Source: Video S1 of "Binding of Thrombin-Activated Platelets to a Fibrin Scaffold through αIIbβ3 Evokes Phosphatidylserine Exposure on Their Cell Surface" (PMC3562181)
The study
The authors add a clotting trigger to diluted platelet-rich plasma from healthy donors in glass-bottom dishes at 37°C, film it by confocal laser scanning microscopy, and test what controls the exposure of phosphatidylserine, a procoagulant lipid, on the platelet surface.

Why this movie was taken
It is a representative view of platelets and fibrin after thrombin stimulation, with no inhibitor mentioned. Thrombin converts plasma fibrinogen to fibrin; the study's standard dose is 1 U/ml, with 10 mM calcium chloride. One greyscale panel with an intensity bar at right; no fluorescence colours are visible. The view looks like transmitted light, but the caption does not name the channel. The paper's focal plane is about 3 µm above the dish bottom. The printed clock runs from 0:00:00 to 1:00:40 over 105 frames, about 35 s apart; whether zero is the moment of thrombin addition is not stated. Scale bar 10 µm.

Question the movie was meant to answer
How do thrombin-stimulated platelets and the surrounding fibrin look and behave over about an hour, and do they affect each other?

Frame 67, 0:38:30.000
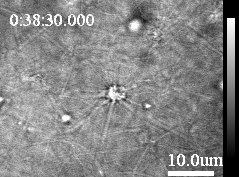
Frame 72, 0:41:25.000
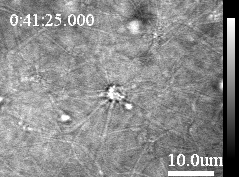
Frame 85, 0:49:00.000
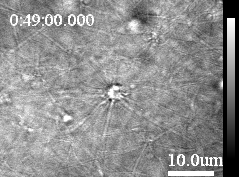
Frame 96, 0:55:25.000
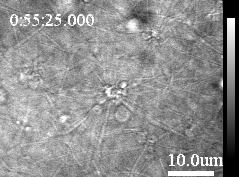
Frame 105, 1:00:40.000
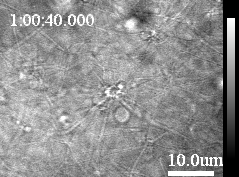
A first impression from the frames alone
Loss of the central platelet body's compact form coincides with recoil of the surrounding fibrin. Seen: the dense core breaks into lobes at 51:55 and is open by 52:30. Over the same steps, fibres on its two sides separate by about 0.7 µm (my earlier measurement), after a long slow inward creep. Established: platelets pull fibrin through integrin αIIbβ3 and actomyosin. Inference: the body carried stored tension until its cytoskeleton or integrin grip failed, so a single platelet or small cluster works as a load-bearing node. The cause could run either way: procoagulant conversion may stop the pulling, or excess load may break the cell.

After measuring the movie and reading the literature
Platelet shape loss coincides with fibrin springing back
When one central platelet body lost its compact shape, the fibrin around it jumped outward by about 0.3 µm in seven of eight directions, and smaller local jumps accompanied shape changes in three other platelets, as if each had been holding the mesh under tension.

Platelets in a fibrin clot pull on surrounding fibres. The first reader saw the large central body lose its compact form at about 52 minutes while fibres moved apart, and proposed that stored tension was let go. The tests that would show cause (myosin or integrin block, calcium or annexin label, faster imaging) cannot be run on this one unlabelled movie.

The observation holds. After slow inward creep, fibrin jumped outward by 1.2-1.4 px, about 0.3 µm, between frames 89 and 91; left and right separated by about 0.59 µm. These are the two largest outward steps of 104. Seven of eight directions moved; straight down hardly did. The body's match to its former image fell from 0.77 to 0.29 over the same frames, after a milder decline from frame 87. A pale ring then grew beneath it.

The best check is inside the movie. Three other star-shaped platelets change at other times, each with its own local outward jump: frames 40, 47 and 62. That makes 4 of 4, chosen by eye. Blind searches place the three smaller sources within about 14 px of the bodies, and those jumps fade with distance, which argues against drift or zoom. The upper-right case is weakest: its contrast does not fall. A jump at frame 81 points to the left edge and has no visible platelet, so recoil can occur without an observed collapse. The central field neither fades with distance nor has a pinned centre.

Frame 90 gives timing. Its upper rows show old fibrin positions and its lower rows new ones, switching at the same rows on both sides, so the recoil probably happened during one scan. In the rows of the body it was 75-100% complete, yet the body was only lobed; it was open one frame later. In this one event, most unloading preceded full opening. Whether a failing platelet released fibres or a snapped attachment collapsed the platelet is open.

The source paper describes retractile foci and later blebbing in this video, and its figures link calcium, annexin binding and blebs. Figures 1-5 and the text I read do not report recoil. Gel relaxation under some contracted platelets, possibly by detachment, is already in print, and integrin inactivation in procoagulant platelets is reviewed. What remains new is recoil in fibrin timed to shape change of individual platelets. Myosin, integrin and procoagulant identity are inferred. An expression of concern attaches to the paper.

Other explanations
1. Drift or zoom (about 1%): against, left and right move oppositely, size is not proportional to radius, and the three other jumps are local.
2. Focus jump that slides oblique fibres sideways (about 6%): for, a single plane and a central field that does not fade with distance; against, steady texture contrast, landmarks that move yet stay recognisable (left spot -2.7 px, ncc 0.92; lower-right remnant +1.26/+1.13 px), and the local repeats. No separate focus test was run on the three small events.
3. Fibre or outside-anchor rupture, with the platelet changing secondarily (about 10%): for, recoil mostly precedes full opening; the 80->81 jump (left edge, about (104,8), the largest step in the left region, 11.9 MAD) has no visible body; straight down barely moves; against, 4 of 4 star-shaped bodies change with their own jump.
4. Fibrinolysis or softening (about 3%): against, fibres persist and the recoil is abrupt.
5. Debris that joined the body at frames 72-75 as trigger: about 9 min earlier; untested.
Active release and overload cannot be told apart here.

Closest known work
Nearest: PMC10465724 (opened by keyword). Thrombin-activated platelets contract a gel; later some stay contracted while 'for some, the underlying gel relaxes, possibly due to detachment'. Same: single platelets lose traction after contraction. Left as new: recoil in fibrin, timed to shape change of individual platelets (4 of 4 in one movie).
PMC5668372 (by keyword): single platelets pull and densify fibrin; no recoil in the passages returned.
PMC10449797 (by keyword): model with filopod detachment, not whole-cell failure.
PMC5459805 (by keyword): synchronised ballooning with thrombin; no fibrin recoil found.
PMC8910683 (by keyword): review; integrin inactivation through calpain and irreversible ballooning in procoagulant platelets; predicts unloading, does not show it.
PMC7998474 (by keyword): clot forces and platelet distribution; no release event found.
Ten searches and openly licensed papers only, so absence is weak evidence.

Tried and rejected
Against or inconclusive: (a) centre of the central field not pinned: best fit (90-96,130) without drift, (144,112) with drift, body at (92,114); blind source 89->90 at (112,120), 90->91 at (80,120), probably because the scan split frame 90; a pooled 89->91 source search was not run. (b) Affine and radius-independent fits are about equal; 1/r is worse. (c) Straight down shows almost no recoil. (d) Body correlation is not lowest at the event for lower right (89 and 43 are lower) or left (80 is lower), and it is contaminated by local motion. (e) Contrast fell in lower right (32 to 23), left (31 to 24) and central (54 to 47), not upper right (28 to 28). (f) For the upper right, the central event gives a step nearly as large (5.5 MAD) as its own (6.3). (g) The earlier apparent sequence of directions was rejected as a scanning effect.

